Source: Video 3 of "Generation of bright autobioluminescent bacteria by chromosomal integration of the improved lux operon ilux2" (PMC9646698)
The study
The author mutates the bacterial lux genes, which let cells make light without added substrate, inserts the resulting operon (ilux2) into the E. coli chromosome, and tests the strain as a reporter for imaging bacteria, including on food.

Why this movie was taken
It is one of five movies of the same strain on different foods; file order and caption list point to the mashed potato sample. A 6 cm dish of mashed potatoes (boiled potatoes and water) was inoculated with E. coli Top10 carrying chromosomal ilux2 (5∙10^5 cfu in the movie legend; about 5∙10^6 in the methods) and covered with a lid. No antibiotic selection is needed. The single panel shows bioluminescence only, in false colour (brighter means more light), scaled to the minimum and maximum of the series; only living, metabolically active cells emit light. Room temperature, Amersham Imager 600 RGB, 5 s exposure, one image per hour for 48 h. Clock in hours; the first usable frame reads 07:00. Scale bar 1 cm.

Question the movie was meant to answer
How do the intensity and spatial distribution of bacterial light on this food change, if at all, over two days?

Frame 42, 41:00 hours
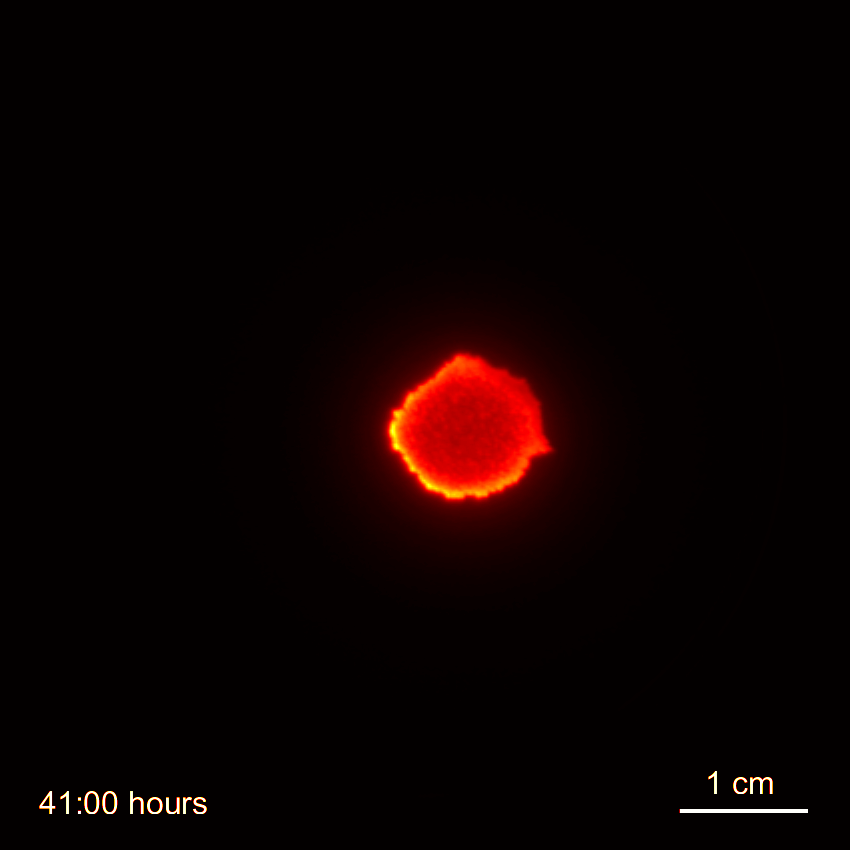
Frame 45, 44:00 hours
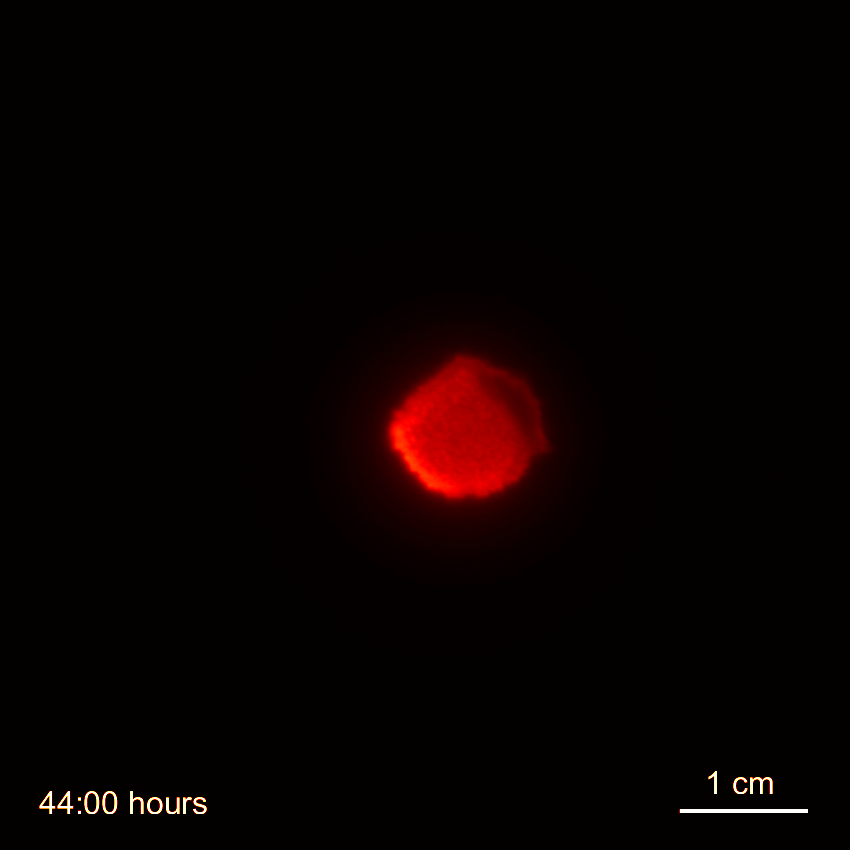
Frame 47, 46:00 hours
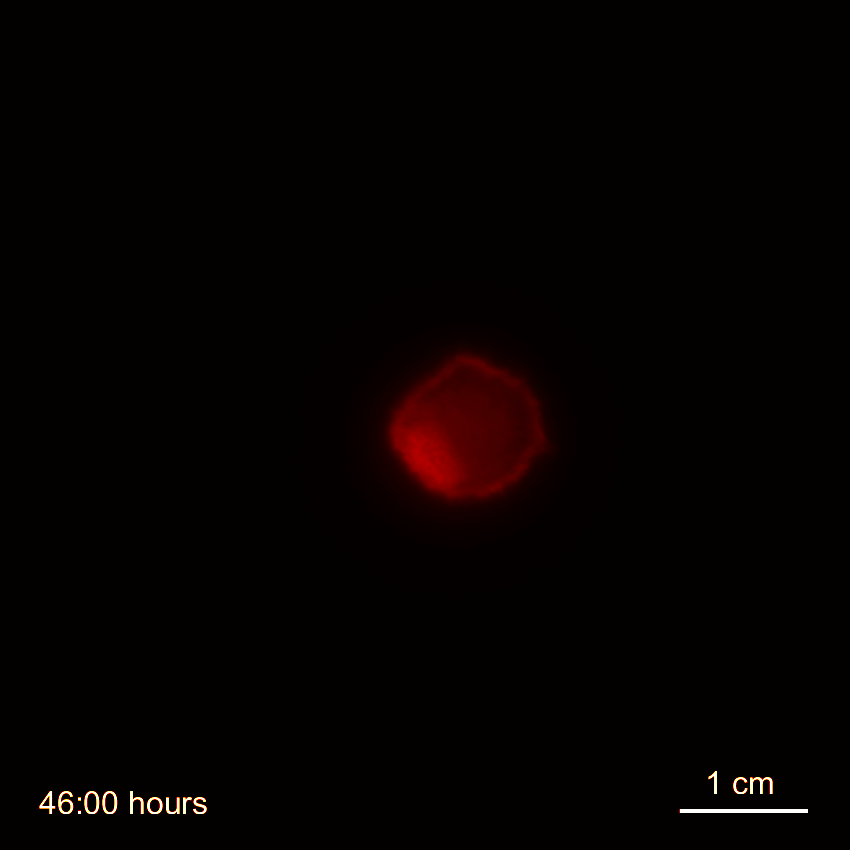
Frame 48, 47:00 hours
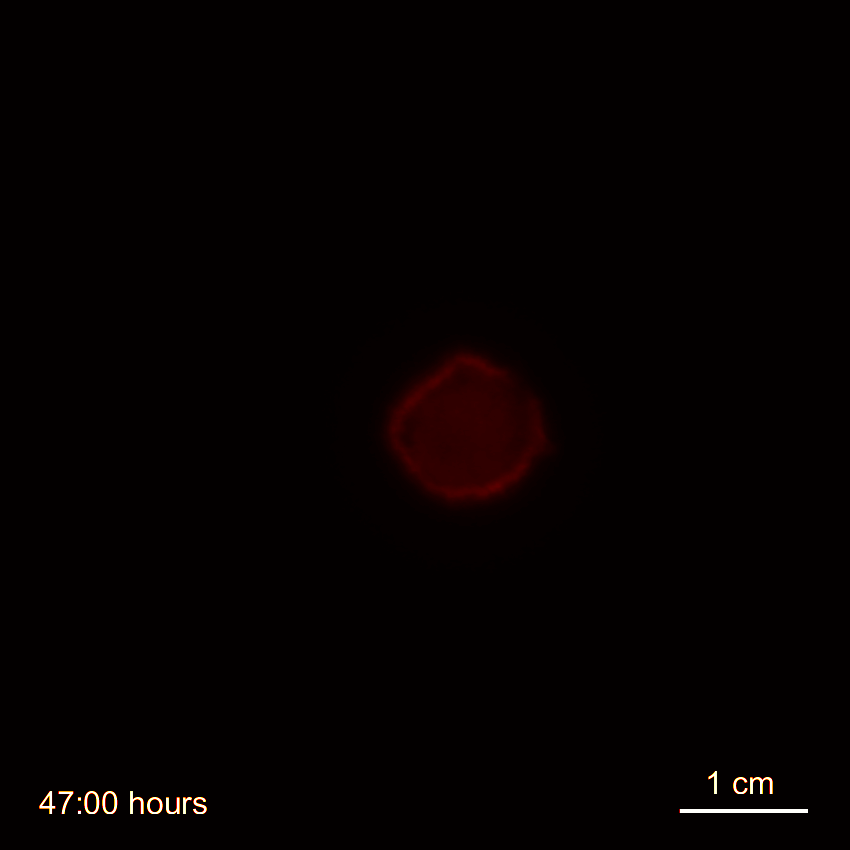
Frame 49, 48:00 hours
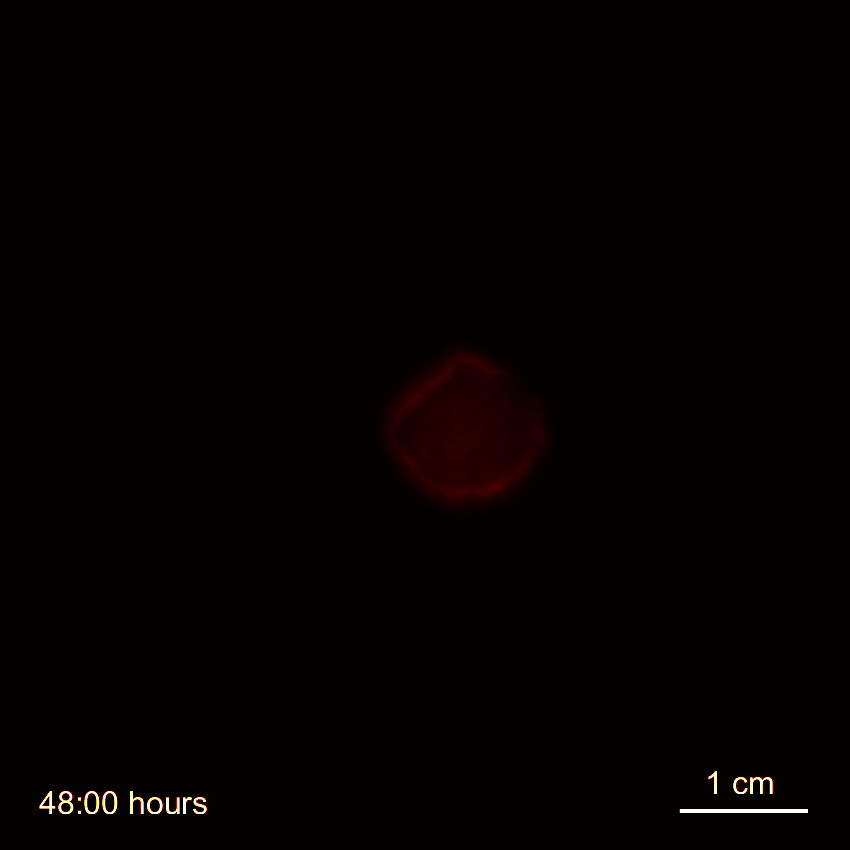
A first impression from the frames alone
A one-way wave of light shutdown crosses the established population in a few hours. Frames: a dark band behind one flank widens from 42-43 h, reaches about mid-patch at 45 h, and leaves only a pocket on the far flank at 46 h. That pocket collapses by 47 h. The notes measure about 5 mm in two hours, with the boundary speeding up and blurring. Inference: simple diffusion from one side should slow with distance, so cells may have crossed a shared limit (oxygen, pH, last usable substrate) in staggered order. Alternatively, an invisible invader may have swept over them. Established knowledge: Bacillus spores can survive boiling, and swarming bacteria can move at millimetres per hour on wet surfaces, so a contaminant film is a serious candidate even though the potato was cooked. The background predicts no travelling wave.

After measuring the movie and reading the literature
Bacterial glow dies from outside inward, lopsidedly
In one dish of mashed potato filmed for two days, a glowing patch of E. coli lost over four fifths of its light in about six hours, darkening from its rim inward and earliest on one side, whereas the paper describes only the opposite order, fading at the centre first.

This is one event in one dish; cause is untested, because no bright field, plating, oxygen or pH data exist.

A drop of self-luminous E. coli on mashed potato peaked at 26 h and faded slowly, the centre more than the rim, as the author says. The movie then reverses that order, which the paper does not mention. From 38-39 h the E to NE rim fails first; between 41 and 47 h the patch loses 84% of its light.

The first reader saw a one-way wave. That is half right. With five of six timing markers the rim darkens before the interior in 12 of 12 sectors; the sixth, hour of steepest drop, gives 7 of 12, with 3 ties and 2 reversed at the NE, where a second loss intrudes. Direction alone explains 48% of arrival times, depth 41%, both 88%. The last pocket at 46 h lies off-centre but 2.7 mm inside the rim. The lead of the NE over the SW rim shrinks from 2.9 to 0.4 h as the marker deepens, so quoted speeds are soft. The W/SW rim brightened 11-17% before failing, in 2 of 8 sectors.

Fogging is unlikely: the outline holds and the halo shrinks, although edge sharpness also falls.

The first reader argued that diffusion should slow with distance. In a closing disc it need not: a small molecule entering from a rim switched on progressively from the NE reproduces the lit area to 1.1 mm2 RMSE. That is the best of 125 settings on seven points, and constant-speed closing (3.9) or a plane (4.4) is not excluded.

My inference, about 55%, is a change entering from the surrounding potato, since the author's food-exhaustion account predicts a surviving rim. Background flora is the leading candidate (about 30%): Bacillus can ring and engulf a rival, but evidence for it in mashed potato is thin, and none was seen. The main rival, about 30%, is cells crossing their own limit at staggered times; the near-synchronous end and prior brightening favour it.

None of four other movies repeats it; egg yolk never reached half of peak, and others faded differently. Fig. 8c stops at 24 h and Fig. S4 has no time course. The nearest opened paper shows death fronts in antibiotic-treated E. coli; what remains new is a single light-loss front without a drug. Replicates on autoclaved and boiled potato with bright field and plating would decide.

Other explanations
1. Intrinsic staggered threshold (about 30%): patch regions cross their own limit (last substrate, acid, oxygen) at different times and nothing travels. FOR: near-synchronous end (25% marker, NE lead only 0.4 h), brightening just before failure in 2 of 8 rim sectors, steepest-drop marker only 7 of 12; constitutive lux E. coli in liquid can show abrupt light truncation linked to carbon (PMC9496673). AGAINST: the best-supplied cells, at the rim, should not go first, unless the bright rim burned through its local store or potato around it was spent.
2. Swarming film crossing at constant speed (part of the contaminant candidate): FOR: B. subtilis rings and engulfs a rival (PMC5515258) and one strain spreads about 1 mm/h (PMC4616241). AGAINST: constant-speed fits are poorer (RMSE 3.9-4.4 against 1.1), not decisive; nothing seen. B. cereus evidence in mashed potato is weak (see closest_known).
3. Condensation or liquid film (about 7%): FOR: lid on, no bright field. AGAINST: outline stays mostly within 1-3 px, halo/patch ratio falls 0.15 to 0.05; but edge sharpness also falls (0.17 to 0.10), which goes the other way, though loss of the bright rim alone could cause it.
4. Drying or temperature (about 5%): untestable; the lid was there to prevent drying.
5. Camera or display artefact (about 3%): opposite flanks change in opposite directions in the same frames. A small dip common to most sectors at 38-39 h could be instrumental or thermal.

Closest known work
Nearest opened: PMC13066622 (passages), death propagating as a front through immobilised E. coli given antibiotic and nutrient. Same: boundary-driven front of loss in dense E. coli. Differs: drug supplied, death dye, hydrogel. Left as new: a rim-inward front of light loss in an undosed patch on food, n = 1.
PMC9646698 (source, passages opened): centre-first decay only.
PMC5515258 (passages opened): B. subtilis rings, engulfs and kills B. simplex; attacker known, agar, no lux.
PMC4616241 (passages opened): swarm speeds.
PMC9496673 (passages opened): abrupt light loss in constitutive lux E. coli in liquid; no space.
PMC12346577 (passages opened): natural B. cereus in cooked mashed potato was below detection before incubation and then counted after short 40-60 C holding; mash contained milk. Weak support for contamination at room temperature.
Searches in checks (PMC titles and abstracts only) returned no light-extinction front in a lux colony.

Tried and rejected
Pure plane wave: R2 0.48 against 0.88 with depth. Synchronous fade of a fixed pattern: sector medians span 42.0-46.4 h. 'Diffusion must slow, so it is not diffusion': rejected by the disc model. My earlier argument that acceleration counts against a constant-speed film: narrowed, since constant-speed closing also accelerates in area and fits only moderately worse. My earlier onset of 39-40 h and 5-10% brightening: corrected to 38-39 h and 7-17%. Steepest-drop marker: contaminated at NE by the second loss, and even without those 2 sectors gives 7 of 10 with 3 ties. Automatic cross-movie front map: failed its own positive control.

